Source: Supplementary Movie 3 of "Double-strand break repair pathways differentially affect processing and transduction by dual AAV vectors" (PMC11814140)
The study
The authors ask which host-cell factors, including DNA repair proteins, affect how recombinant AAV vector genomes are processed and expressed in the nucleus of cultured human U2-OS cells. Such genomes can join together (concatenate).

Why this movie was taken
It is one of three movies of drug-treated cells (1-3), with three of DMSO controls (4-6). Cells stably express nuclear LacI-mNeonGreen, shown here in grey. It binds the 64 lacO repeats on each vector genome, so double-stranded genomes can appear as bright foci; unbound protein gives a diffuse nuclear signal. Cells were pretreated for 8 h with B02, a Rad51 inhibitor (10, unit lost in the text, presumably µM), then given AAV2 lacO.CMV.mScarlet vector at 1e6 genomes per cell with B02 still present. Single panel, maximum projection of a 10-micron stack, one stack every 6 min, imaging begun 4 h after vector. The 306 frames would cover about 30.5 h if none were skipped; the exact start is not stated. The field was cropped and computationally stabilised on the nucleus, probably the cause of the tilted black edges. No clock or scale bar is visible in the two frames seen.

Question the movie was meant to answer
How do the LacI-mNeonGreen signals in the nucleus behave over time in a cell treated with B02?

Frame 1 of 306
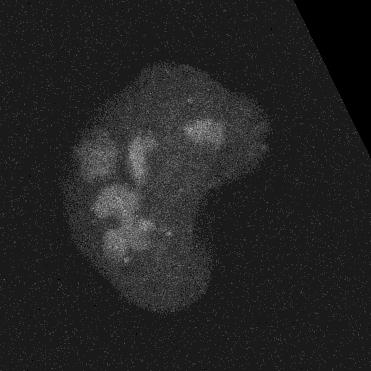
This U2-OS nucleus is meeting incoming AAV2 genomes with its Rad51 inhibited. From other work, AAV particles travel through endosomes to the nucleus and release single-stranded DNA, which must become double-stranded by second-strand synthesis or by annealing of complementary strands before it can be transcribed. Host repair proteins then act on its hairpin ends, and genomes can circularise or join into concatemers. LacI binds lacO only as duplex DNA, so a focus reports a converted genome or a cluster of them, not arriving capsids or single strands. B02 impairs Rad51's DNA binding and strand exchange, so the experiment asks whether foci still appear, grow, move or merge without normal Rad51 activity.

At about 4 h after vector, if this is the start of imaging, most LacI-mNeonGreen is still unbound, filling an indented, kidney-shaped interphase nucleus. Its large, soft-edged brighter bodies are probably nucleoli holding free reporter, since they are far too broad and diffuse for vector foci. Only a few faint points stand out, two of them beside the lower nucleolar group and one near the opposite end. They could be the first double-stranded genomes, but small reporter aggregates or noise would look similar; persistence and brightening would favour genomes.

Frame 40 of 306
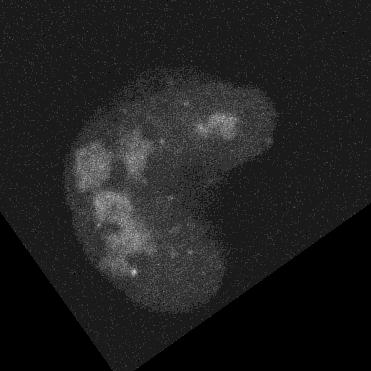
Double-stranded vector genomes are probably accumulating despite B02, slowly and in small numbers. Over these roughly 4 h, the point at the lower tip of the nucleolar group persists and brightens into the clearest focus, most noticeably in the second half. That persistence favours a genome over noise for this point, though a reporter aggregate is not excluded. Its gain could mean more duplex lacO gathered at one site, by conversion of clustered genomes or by joining, or fuller LacI occupancy; I see no foci merging into it.

Fainter points become more numerous, appearing beside the middle nucleolus, in the lower lobe and at the nuclear margin. They shift between time points, so most cannot be followed individually, and some may be noise.

Most reporter remains diffuse or in the presumed nucleoli, which slowly change shape while the nucleus stays in interphase. Without the DMSO control, this shows only that B02 has not prevented focus formation, not whether it changed its rate.

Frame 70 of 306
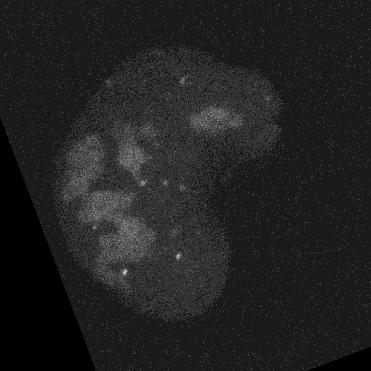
Duplex vector genomes continue to accumulate with Rad51 inhibited, and several sites are now stable enough to look like real genome foci. Over about 3 h, a second strong focus emerges in the lower lobe. Two points lie close together there midway, and one brighter point remains from about frame 60. They may have joined or clustered, but one could have faded or left, or the two could overlap in projection; I do not see a clear fusion.

The older focus by the lower nucleolus dims and then recovers, so its brightness alone is a poor count of genomes. Fainter foci sharpen at the tip of the middle nucleolus, in the central nucleoplasm and in the upper lobe. They sit beside the presumed nucleoli or away from them.

Meanwhile the diffuse and nucleolar reporter dims as the nucleus spreads, so the foci are not brightening through a general rise in signal. Dilution or bleaching probably explains the loss better than capture by so few foci.

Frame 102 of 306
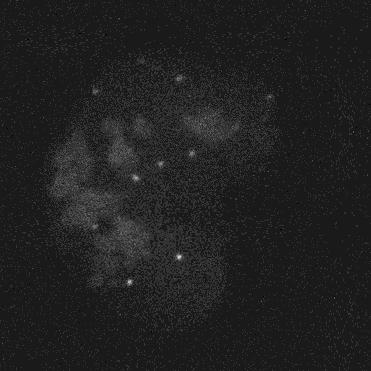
The Rad51-inhibited nucleus now holds a small, lasting set of probable vector genome foci, and over about 3 h they move more than they multiply. About ten can be picked out, most already present as fainter points. The persistence of those at the nuclear margin and in the gap between the lower nucleoli makes noise less likely.

Three central foci show the mobility best. The one at the tip of the middle nucleolus shifts little, while the other two wander, approach their neighbours and separate again; the outermost first drifts toward the lower lobe, then up toward the upper nucleolus. Proximity alone therefore does not make genomes join, and I see no clear fusion. A faint point near the strong lower-lobe focus sinks to the limit of detection by the end. The strong focus gains nothing as it goes, so fading is more likely than joining.

Free and nucleolar reporter keeps dimming while the foci remain distinct. LacI exchange from the free pool could maintain them despite bleaching, as could further duplex lacO; contrast alone cannot show genome gain.

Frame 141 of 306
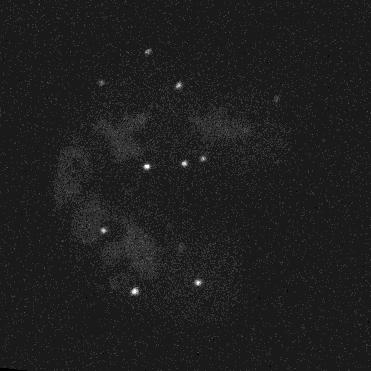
The Rad51-inhibited nucleus keeps essentially the same ten or so probable genome foci for nearly 4 h, so formation of new visible foci has nearly stalled while the existing ones persist. The middle of the three central foci moves close to the outermost, then nearer the one by the nucleolar tip, and then back, without joining either. This suggests the genomes are held in separate, locally mobile domains, probably by chromatin, and that contact alone is not enough to join them.

Growth starts at only some sites. The focus in the gap between the lower nucleoli leads, holding more than twice its earlier signal from about frame 130, which could mean more duplex lacO there or fuller LacI occupancy. Several other foci dip together with the free reporter around frames 124 to 134 and then recover, so a focus shift contributes to the late rise. By the end, however, the foci at the nucleolar tip, in the lower nucleolar region and at the top of the upper lobe exceed their levels before the dip, so part of that rise is probably real gain.

Free reporter ends well below where it began, and one presumed nucleolus now looks hollow, perhaps because LacI is excluded from its core. The nucleus shows no sign of entering mitosis.

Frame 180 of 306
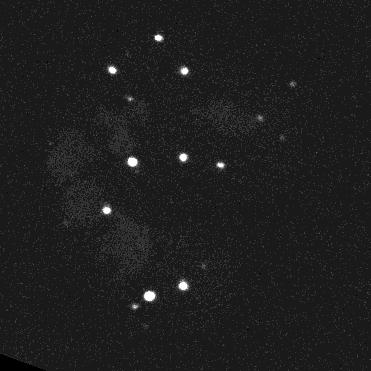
The established foci have entered a phase of strong growth in place despite Rad51 inhibition. They do so one after another: the strongest lower focus has doubled over its earlier level by about frame 142 and tripled by about 152, the upper-lobe and lower-lobe foci follow over the next hours, and the outer central and last upper-lobe foci reach the same point only near frame 160. They stay separate: the central trio spreads apart, and the two strong lower foci draw closer without joining. Visible fusion therefore does not explain the gain. Free reporter stays roughly level until about frame 166 and then fades, so gains of severalfold are also hard to attribute to focus depth or a general signal rise.

More duplex lacO at each site is likely, through conversion of clustered single strands, joining below resolution or new DNA synthesis, though fuller LacI occupancy remains possible. Starts spread over about 3 h suggest that local events at each site matter, perhaps within a permissive nucleus-wide state such as a cell-cycle stage. Captured reporter may contribute to the late fall of the free pool, alongside bleaching.

New faint foci persist beside the upper nucleoli and the strongest lower focus, so the earlier stall was temporary.

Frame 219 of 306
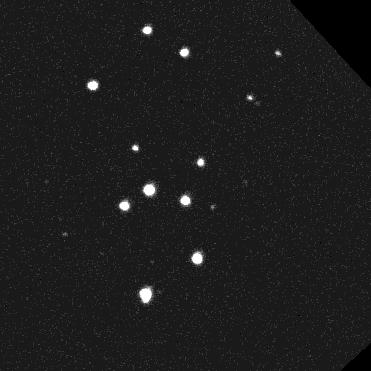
The Rad51-inhibited nucleus keeps enlarging its vector foci as the visible free reporter runs out. Nucleolar LacI-mNeonGreen fades quickly and is essentially gone by about frame 199, while most large foci grow or hold and faint ones beside the upper nucleoli sharpen. Capture by accumulating lacO could contribute to that loss, but bleaching or reporter turnover may be enough: one of the study's DMSO cells loses its free reporter over a similar time with only a few dim foci. Scarce reporter could make later foci underreport genomes, and clipped brightness hides gains in the largest.

The best candidate for joining is the strongest lower focus: its small satellite touches it by frame 187 and does not reappear separately. The combined focus looks compact, then pear-shaped by frame 213, suggesting two associated clusters rather than one blended mass. Projection overlap is possible, and contact does not prove DNA ligation.

Elsewhere the genomes stay mobile and separate. The middle central focus moves rapidly toward the lower lobe between frames 206 and 213, the innermost approaches the one between the lower nucleoli, and the two strong lower foci move apart.

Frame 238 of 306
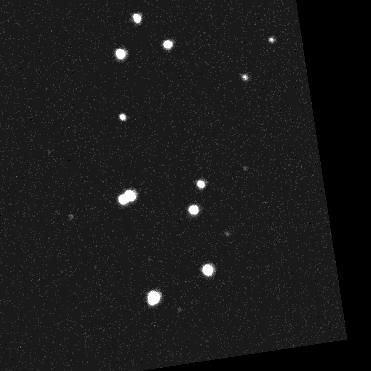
Two large vector clusters now associate and stay together despite Rad51 inhibition. What are probably the innermost central focus and the one from between the lower nucleoli close in over somewhat less than an hour, join by frame 227 and remain in contact for just over an hour, while their shared axis turns. This is the clearest pairing so far, and lasting contact makes a chance pass less likely. Two lobes persist, so the clusters have not blended. Chromatin confinement or a shared compartment could hold them, as could bridging by LacI if this reporter can tetramerise; DNA joining is possible but not shown, and projection overlap remains an alternative.

The strongest lower focus keeps its satellite and becomes more compact, supporting stable association there too. Elsewhere two upper-lobe foci converge and two central ones draw closer without touching, while a smaller focus moves away from the central group toward the upper lobe. Foci move closer across the nucleus yet spread slightly along its length, so reshaping may bring some together. The smaller, less clipped foci still gain about a quarter or more in signal although no free reporter is visible, so LacI keeps loading onto them and duplex lacO may still be accumulating; clipping hides any such gain in the largest.

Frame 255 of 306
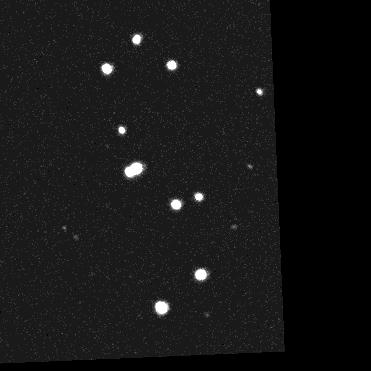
The two clusters that paired earlier now travel as a unit, which strengthens the case that they are physically held together despite Rad51 inhibition. Over about 1.7 h they turn and move steadily away from the lower foci toward the upper lobe without parting, so contact has now lasted about 2.8 h. Both lobes remain distinct, so tethering or a shared chromatin compartment fits better than complete blending; the frames cannot show whether DNA ends are joined.

The two other central foci are a useful contrast: they lie almost against each other from about frame 240 to 248, briefly overlapping, and then separate. Nearly an hour of close proximity is therefore not enough to hold two clusters. The strongest lower focus looks pear-shaped or two-lobed until frame 244, then stays round from frame 247. Its satellite may have merged or compacted into it, though stacking in depth and clipping could hide two lobes.

The upper-lobe trio spreads again, so its earlier convergence was transient. Growth continues modestly, clearest in the small focus between the pair and the upper lobe, which gains about a fifth; clipping limits what the large ones can show. One small focus leaves through the cropped edge, so its loss is not genome loss.

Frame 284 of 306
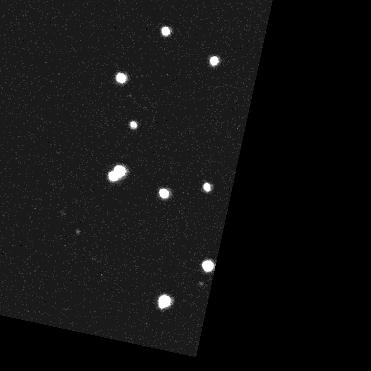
The paired vector clusters stay together despite Rad51 inhibition, and their changing outline shows they have not blended. They look almost round near frame 265, when all foci briefly dim in a focus shift, and again near frames 276 to 280, when they do not; between and after these times they elongate along changing directions, with two clear lobes by frame 284. Their contact has now lasted about 5.7 h. Rotation that briefly stacks the lobes in projection explains this better than fusion and separation, and suggests a durable tether, whether DNA linkage, reporter bridging or shared chromatin.

This weakens my earlier suggestion that the strongest lower focus merged with its satellite: it too becomes lopsided again, so its round phase may have been a change of viewing angle.

Other genomes remain independently mobile. The two remaining central foci move steadily apart, the upper trio spreads, and the strong lower pair approaches by frame 279 and then parts. The foci show no clear further growth, though clipping and scarce reporter could hide it. They keep their overall arrangement, with no sign of mitotic partitioning; losses at the cropped edge are not genome losses.

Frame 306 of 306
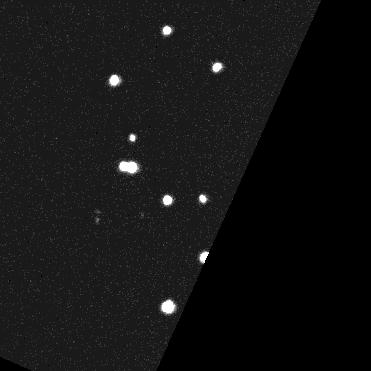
The Rad51-inhibited nucleus ends with about nine large, separate vector clusters, and the paired one still holds after about 7.9 h of contact. Its lobes look nearly merged from about frame 295 to 302, then separate again into two along a new axis. That repeats the earlier cycle, supporting two tethered clusters that rotate rather than one blended body. The pair also moves closer to the small focus on its upper-lobe side, but they do not touch.

Two faint foci beyond the pair converge by frame 291 and stay close, and a third persists beside a central focus from about frame 299. They may be newer or smaller duplex genomes, though their dimness could also reflect scarce reporter. The central foci drift slightly together again, so their separation was not lasting.

The large foci show no clear growth. Across the movie, B02 did not prevent genome foci from forming, enlarging or associating in this cell; whether it slowed or reduced any of this needs the DMSO movies.

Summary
AAV delivers single-stranded genomes to the nucleus, and LacI-mNeonGreen binds their lacO repeats only once they are duplex, so lasting foci probably mark converted genomes. In this Rad51-inhibited cell, a few faint points amid diffuse and presumed nucleolar reporter became about ten small foci by 10 h of imaging (frame 102; about 14 h after vector if imaging began at 4 h). They moved locally, and their number nearly stalled until about 14 h. From about 13 to 16 h (frames 130 to 160) they began strong growth one after another while staying separate, so duplex lacO probably accumulated at each site. Visible free reporter was essentially gone by about 20 h, through bleaching or turnover and possibly capture. Smaller foci still gained signal until about 25 h (frame 255). From about 23 h (frame 227) two large clusters stayed in contact to the end at 30.5 h, turning together without lastingly blending. About nine bright sites remained, counting that pair as one, with no clear growth after frame 255, although clipping and scarce reporter could hide it. The nucleus showed no sign of mitosis.

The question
With B02 present, LacI-mNeonGreen shifted from a diffuse and nucleolar pattern (frame 1) to small foci (frame 102), then to bright, persistent foci (frames 130 to 219). Most foci moved and approached one another without joining. One pair associated lastingly (frames 227 to 306), and a satellite probably associated with the strongest lower focus around frame 187. The movie answers the question clearly for the visible behaviour of this one cell, but only partly for genome biology: LacI signal cannot separate duplex conversion, concatenation and fuller reporter occupancy. Alone it cannot show what B02 changed. Beside the other movies, the three B02 cells reach more total focus signal than the three DMSO cells, so B02 clearly does not abolish foci. However, display settings may differ, the brightest foci are clipped, start times vary and three cells each are few. How completely Rad51 was blocked is not visible.

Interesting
Separate foci began to grow within about 3 h of one another, but not together. A permissive nucleus-wide state, perhaps S phase, on whose replication machinery second-strand synthesis is reported to depend (PMC12785796), could combine with local events at each site. I am fairly sure of the staggered starts but unsure of the cause. A PCNA cell-cycle marker, cell-cycle arrest and a lacO-binding reporter at higher supply would test it.

The paired clusters turned together for about 7.9 h, and their two lobes kept reappearing, whereas two other central foci lay almost in contact for nearly an hour and parted. The pair is probably tethered, by linked DNA, shared chromatin or LacI bridging. I am fairly sure of the lasting association, but not of its mechanism. Differently labelled lacO and tetO vectors, non-tetramerising LacI, 3D tracking and long-read sequencing of junctions would help.

Only about ten sites became bright despite a dose of 1e6 genomes per cell, and several grew from early faint points. Early sites may favour further conversion, or scarce reporter may hide other genomes. One DMSO cell lost its free reporter with few foci, so capture is not needed for that loss. I am unsure which. DNA FISH for both strands at the end, plus uninfected and no-lacO controls for bleaching, would distinguish them.

